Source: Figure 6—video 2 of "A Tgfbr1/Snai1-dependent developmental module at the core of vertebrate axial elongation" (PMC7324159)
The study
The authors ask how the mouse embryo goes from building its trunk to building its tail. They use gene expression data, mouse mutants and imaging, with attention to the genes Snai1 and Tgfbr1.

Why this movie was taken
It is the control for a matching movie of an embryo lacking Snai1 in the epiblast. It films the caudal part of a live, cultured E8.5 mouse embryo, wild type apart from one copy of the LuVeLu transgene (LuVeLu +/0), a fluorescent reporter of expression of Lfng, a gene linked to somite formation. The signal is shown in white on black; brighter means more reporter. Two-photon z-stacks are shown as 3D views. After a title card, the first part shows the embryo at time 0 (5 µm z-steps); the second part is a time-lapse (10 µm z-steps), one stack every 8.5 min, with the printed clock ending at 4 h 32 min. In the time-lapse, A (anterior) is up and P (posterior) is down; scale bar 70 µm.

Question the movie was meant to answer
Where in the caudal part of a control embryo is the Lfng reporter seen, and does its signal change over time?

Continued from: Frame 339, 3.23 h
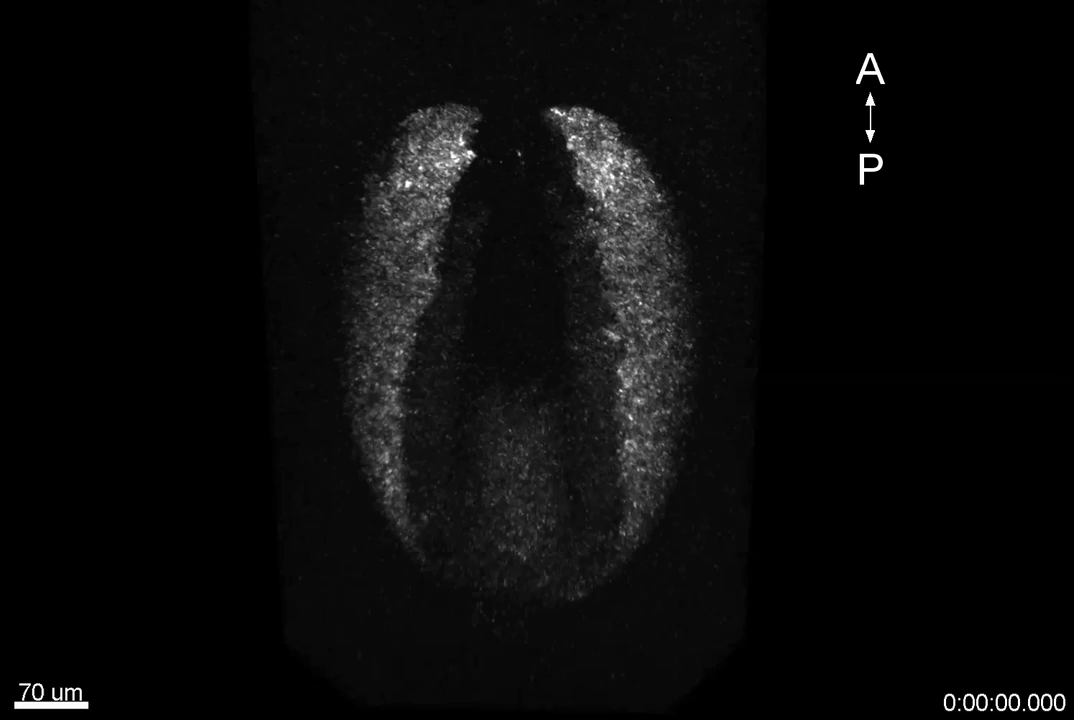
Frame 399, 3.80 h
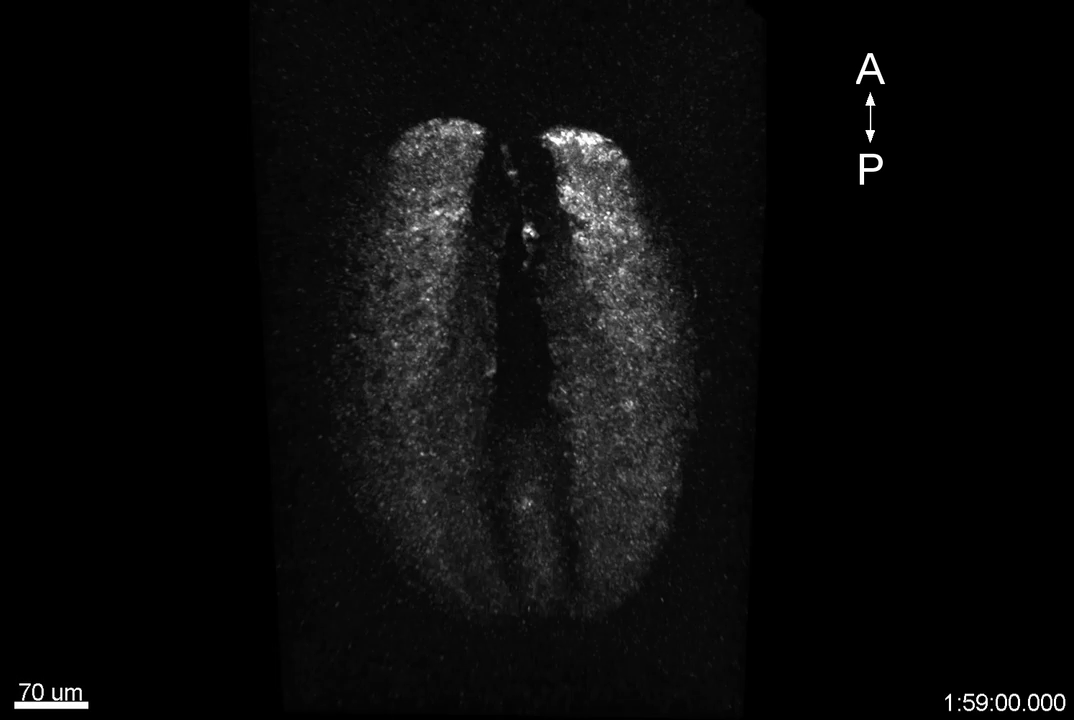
The PSM's Lfng reporter is now changing with time. By about 1 h on the printed clock, the nearly continuous Venus in each strip has resolved into a narrow anterior-tip band and a broader mid-PSM domain, with dimmer cells between. The mid domain's front then shifts roughly 70 µm toward the tip on both sides by 1:59, as the cells just behind it dim. The tissue does not travel with it: fine cellular texture in the anterior and mid PSM stays nearly in place, so successive cells probably take turns transcribing the reporter, which argues against purely stable anterior expression. The tip band persists and sharpens, more strongly on one side, perhaps where oscillations slow before segmentation.

The caudal end is also moving. Posterior PSM texture slides tailward by about 20 µm relative to the front, opposite to the wave, as expected if the axis is still elongating, although a slow tilt could contribute.

Formerly dim tissue along the medial edges now carries two to three times more Venus, possibly the next pulse beginning or newly added mesoderm, and the dark midline gap narrows by about a third. The posterior midline patch stays nearly constant. A few bright midline cells appear from about 0:17 and show no comparable wave. A full cycle, and its period, remain unproven until the mid-PSM refills.

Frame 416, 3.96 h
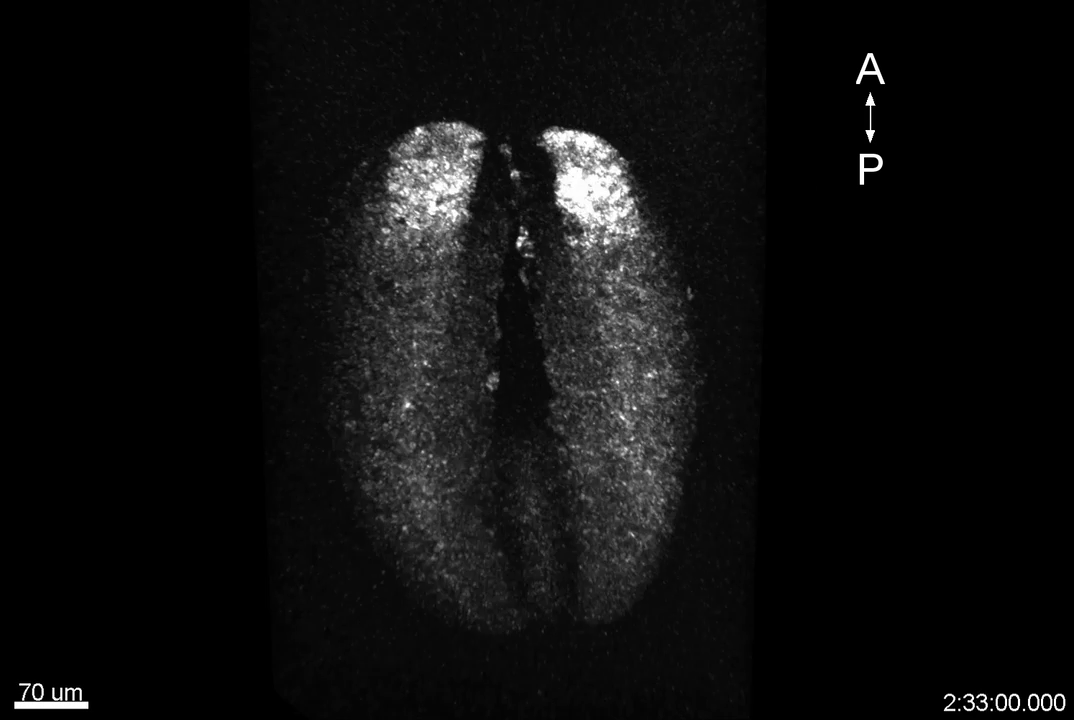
The wave that was moving forward now slows and condenses in the anterior PSM, where cells raise their Lfng reporter output. On both sides Venus climbs just behind the tip into a block roughly 80 µm long, continuing a rise that began near 1:45. The block's peak advances only about 10 to 30 µm between 1:59 and 2:33, less than the earlier wave covered in a similar time on at least one side, as expected if oscillations slow before segmentation. Mesp2-dependent Lfng transcription could add to the rise. At 2:24 nearly the whole PSM, front and back, brightens about 1.3-fold in a single stack, which is probably a change in imaging or display; allowing for it, the block still gains roughly 1.6- to 1.9-fold. No somite boundary is visible, so this block may only foreshadow one.

Cells just behind the block dim before that step, leaving a steep posterior edge. More posterior PSM cells brighten modestly even allowing for the step, perhaps the next pulse, while the posterior midline patch fades.

The sharp step now resembles the T = 0 pattern, so its absence at the start of the time-lapse may reflect a different clock phase. The older tip band, now outshone by the new block, is probably left over from the previous cycle.

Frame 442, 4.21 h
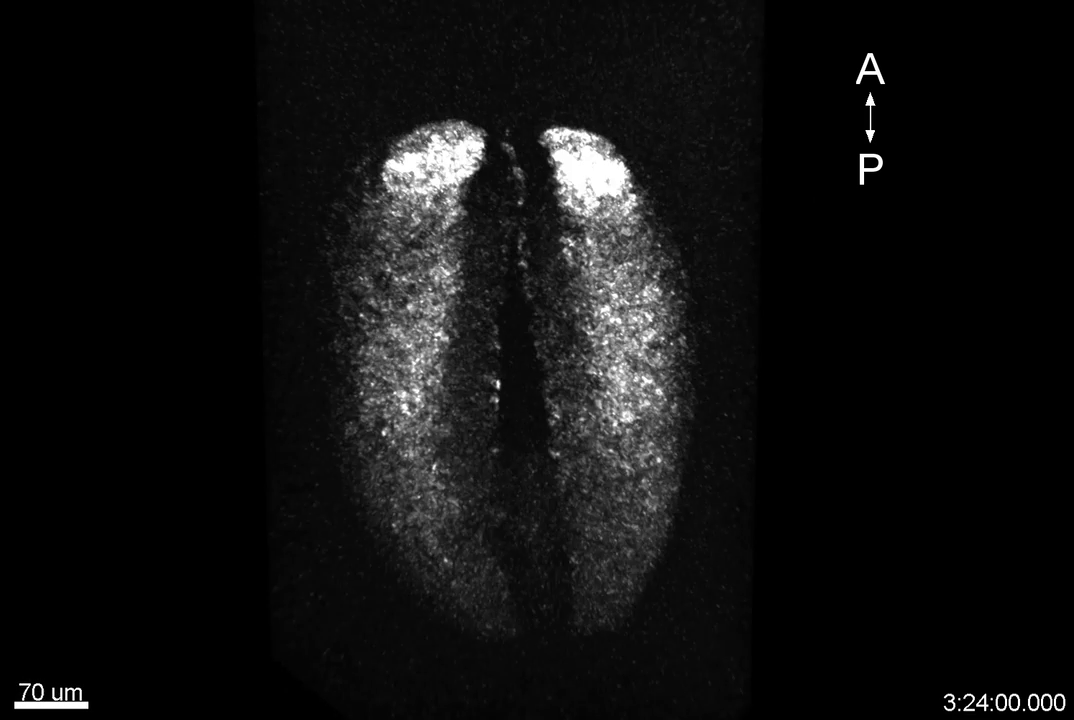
The PSM has started another cycle: the mid-PSM, which had dimmed behind the first wave, refills with Lfng reporter signal on both sides. Broad, weak Venus strengthens from about 2:50 and becomes a distinct mid-PSM domain by 3:24, roughly doubling, while the posterior-most PSM dims slightly. That sequence fits a pulse passing forward through successive cells. The first mid-PSM domain peaked near 0:50, and this one is still rising at 3:24, so the interval already exceeds about 2.5 h, longer than the roughly two-hour mouse clock.

Meanwhile, anterior cells stay intensely Venus-positive, but the block's posterior edge moves forward by about 20 to 30 µm, more on one side. Its rear cells have probably stopped transcribing the reporter and are losing unstable Venus, narrowing the domain as the next boundary is prepared.

The posterior midline patch loses over a third of its signal as the mid-PSM brightens. That fits falling reporter expression in the streak region, but tissue closing over it or sinking deeper could do the same. The medial PSM edges hold their level. The bright midline cells go their own ways, an anterior one fading and a more posterior one staying bright, which does not follow the wave.

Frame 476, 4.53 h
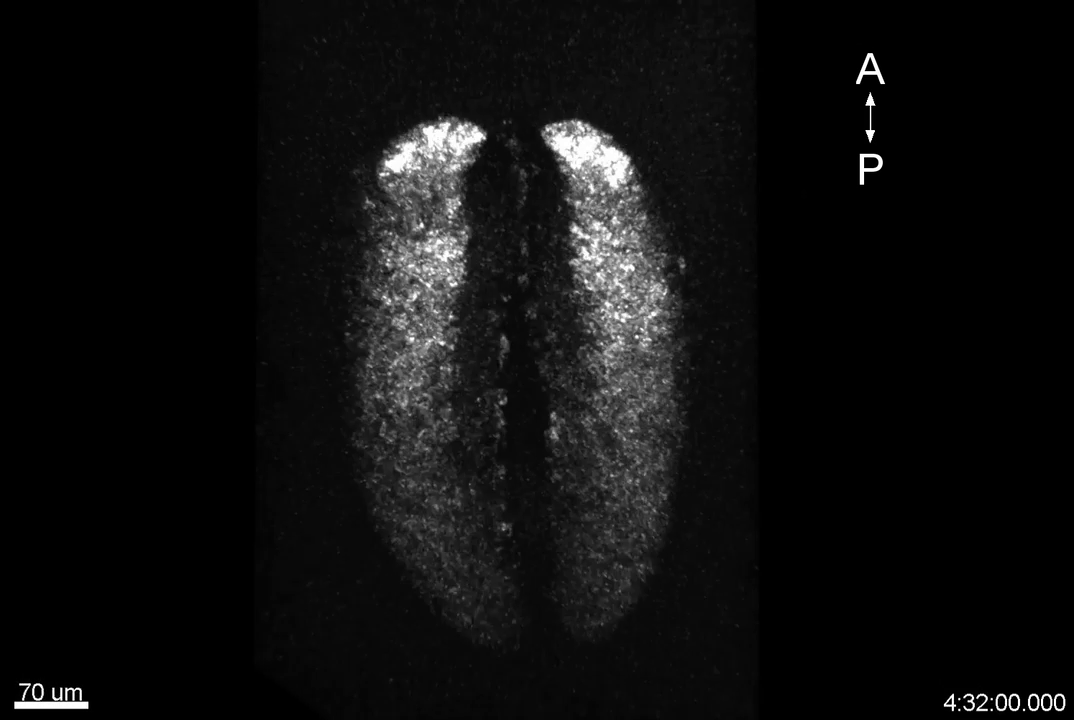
The PSM carries its second wave forward, and the clock reading now rests on two similar passes. The mid-PSM Venus domain that refilled by 3:24 peaks near 3:50 and shifts anteriorly on both sides by roughly 70 µm over 68 min, as cells behind it dim. The cells do not travel with it: cellular texture in the anterior and mid PSM barely moves, while the posterior PSM has slid tailward by a few tens of micrometres over the whole time-lapse. Successive cells therefore probably switch the reporter on and off while the caudal axis elongates beneath the wave, although a slow tilt could add to that slide.

Ahead of the wave, the anterior block keeps shrinking from its rear into a narrow, oblique tip band, separated from the new wave by a dimmer zone, clearer on one side. Those cells have probably ended their Lfng pulse and are losing unstable Venus.

The mid-PSM pattern resembles that at about 1:30, and its peaks lie close to 3 h apart on both sides. That single recurrence is longer than the roughly 145 min reported for LuVeLu in younger cultured embryos (PMC9340547), perhaps because of culture or laser exposure.

The movie ends before this wave condenses anteriorly or a third pulse clearly fills the posterior PSM. It still answers the question: the control PSM shows recurring, bilateral, forward-moving Lfng reporter activity. Somite formation itself is not visible.

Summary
In the caudal mouse embryo, presomitic mesoderm (PSM) cells run a segmentation clock that switches Lfng on and off. LuVeLu's unstable Venus reports that transcription with some delay. In the T = 0 stack, both PSM strips carry an intense anterior band and a broad, weaker posterior field, and the changes there are only rotation.

In the time-lapse (printed clock), Venus first fills most of each strip. By about 1 h it resolves into a tip band and a mid-PSM domain, whose front shifts anteriorly by 1:59. From about 1:45 anterior cells brighten into an intense block that creeps forward ever more slowly, as expected if oscillations slow before segmentation, while cells behind dim. A 1.3-fold jump across nearly the whole PSM at 2:24 is probably an imaging change and does not account for these patterns. The mid-PSM refills from about 2:50, peaks near 3:50, and moves forward by 4:32 as the anterior block narrows to an oblique tip band. Cellular texture stays in place anteriorly and slides tailward posteriorly, against the wave, so successive cells probably take turns transcribing the reporter rather than migrating.

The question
The Lfng reporter is seen in both PSM strips, strongest anteriorly and weaker posteriorly, with a mostly dark midline apart from scattered bright cells and a faint posterior patch that fades. Its signal changes over time: two forward-moving waves pass on both sides, about 3 h apart.

The movie answers location clearly; the T = 0 views at 1.42 and 2.17 h show the two domains, although depth limits make the outer edges uncertain. It answers dynamics clearly in kind, by comparing 1:59, the later anterior block, the refill by 3:24 and 4:32. Period is answered only partly, because one recurrence is seen; LuVeLu in younger cultured embryos cycles about every 145 min (PMC9340547). Somite formation and the effect of Snai1 loss are not shown here.

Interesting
1. Weak Venus lies between the posterior strips, stays steady for about two hours, then fades nearly away by 4:32 without recovering. The primitive streak, where LuVeLu is known to be active in younger embryos (PMC9340547), or newly ingressed mesoderm may express Lfng before reaching the PSM; one fade does not show cycling. Confidence is moderate to low, since drift or depth could contribute. Lfng intron in situ hybridisation with T and Tbx6 staining, plus shallower resliced stacks, would test it.

2. Isolated bright cells line the midline and medial PSM edges, appearing from about 0:17 and brightening or fading without following the wave. They could be another cell type, out-of-phase cells or autofluorescent dying cells. Their presence is clear, their identity unknown. Nuclear tracking, a caspase stain and reporter-negative littermates would distinguish these.

3. The wave slows as it brightens into the anterior block, which then shrinks from its rear into an oblique band, with small left-right differences. This may show a separate anterior control of Lfng; transgenes carrying one Lfng enhancer drive mainly the anterior stripe and only weak cyclic expression (PMC2776510), and Mesp2 may act there. It may also show imperfect bilateral synchrony. Confidence is moderate for the first and low for the second, given tilt. Imaging LuVeLu in Mesp2 mutants and measuring phase on each side across several embryos would test both.

